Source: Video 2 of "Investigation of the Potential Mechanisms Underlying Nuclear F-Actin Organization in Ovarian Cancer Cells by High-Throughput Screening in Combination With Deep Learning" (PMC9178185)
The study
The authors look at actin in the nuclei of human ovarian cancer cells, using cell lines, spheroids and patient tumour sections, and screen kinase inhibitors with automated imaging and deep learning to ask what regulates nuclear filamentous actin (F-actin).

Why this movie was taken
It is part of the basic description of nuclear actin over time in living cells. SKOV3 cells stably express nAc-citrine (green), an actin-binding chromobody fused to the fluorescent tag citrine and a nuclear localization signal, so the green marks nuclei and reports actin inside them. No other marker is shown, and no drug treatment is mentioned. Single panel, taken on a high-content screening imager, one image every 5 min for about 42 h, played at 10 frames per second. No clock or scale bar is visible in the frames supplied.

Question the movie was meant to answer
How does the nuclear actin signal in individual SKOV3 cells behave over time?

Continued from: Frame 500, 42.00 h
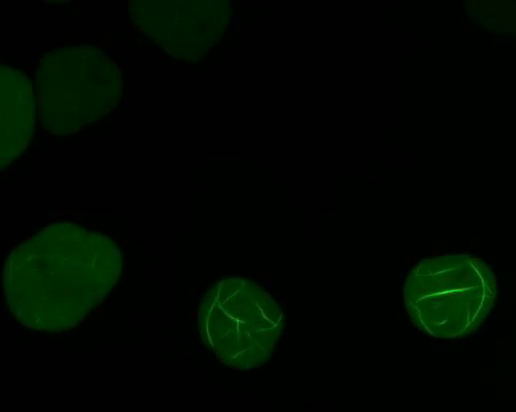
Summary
Each SKOV3 nucleus keeps its own balance between dispersed actin and filaments, reported by the nAc-citrine chromobody. At 0 h one nucleus already holds long crossed cables, one holds fine filaments, and others look smooth. The cabled framework lasts about 15 h, turning and bending with its nucleus, probably because cytoskeletal forces act through the envelope. At 15.21 h the nucleus has dispersed but two bundle pieces remain; by 15.30 h they are gone and a rounded cell with a labelled rim is left, as expected if envelope breakdown frees the probe to bind cortical actin and exposes the bundles to disassembly. Two nuclei reform by about 18.2 h and contain short rods by 20.48 h. The rods give way to fewer, longer strands by about 24 to 27 h, probably through elongation and bundling, and these frameworks persist to 42 h. The lower-left cell gains fine filaments before apparent mitosis at about 1.8 h, refills its new nucleus with them by 4.3 h, then thins them over the next hours. An upper, long-smooth cell gains thin strands at about 21.5 to 22.1 h, divides between 22.21 and 23.85 h, and gives two smooth daughters.

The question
The movie answers this partly. Nuclear actin in individual cells is neither fixed nor rapidly flickering: thick frameworks last many hours (0 to 15.12 h, then about 24 to 42 h), vanish within about ten minutes at mitotic entry (15.12 to 15.30 h) and are rebuilt in both daughters (about 19.8 to 27.31 h). Other cells change during interphase: filaments multiply before division in two cells (0 to 1.4 h; 21.5 to 22.1 h), and the lower-left cell's network thins after 5 h, drops below detection for much of 29 to 40 h and partly returns by 42 h. Because so few cells are followed, these patterns may not be typical. Focus and nuclear tilt mimic filament loss and gain, weak reporter could hide fine filaments, the chromobody may stabilise actin, and filament lifetime says nothing about subunit turnover.

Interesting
1. Nuclear actin may polymerise as cells approach mitosis. Two cells gain filaments within the hour or two before envelope breakdown, and in companion movie S3 a smooth nucleus fills with filaments over several hours and then divides. In zebrafish embryos nuclear F-actin also peaks at prophase [PMC10214854]. Confidence is moderate. Image many cells with a cell-cycle reporter and a chromatin marker, in 3D, and confirm with phalloidin.

2. Bundles rotate with the nucleus through repeated reversals, and two strands meet at a corner that turns with them (34.83 to 36.81 h). They may be anchored to the envelope or nuclear interior; nuclear actin filaments sometimes join the lamina in U2OS cells [PMC4110419]. Co-rotation is clear; anchorage is moderately likely. Image in 3D with lamin and chromatin markers, disrupt LINC complexes or dynein to test the torque, and cut bundles by laser.

3. Daughters take different paths: two cabled sisters consolidate their rods, one cell thins its network, and two daughters of a mother with thin strands stay smooth. Sisters match each other, but daughters need not match the mother. Confidence in the difference is fairly high, in the cause low. Track many lineages at matched reporter levels, use FRAP to measure turnover, and perturb cofilin, formins and exportin-6 after mitosis.

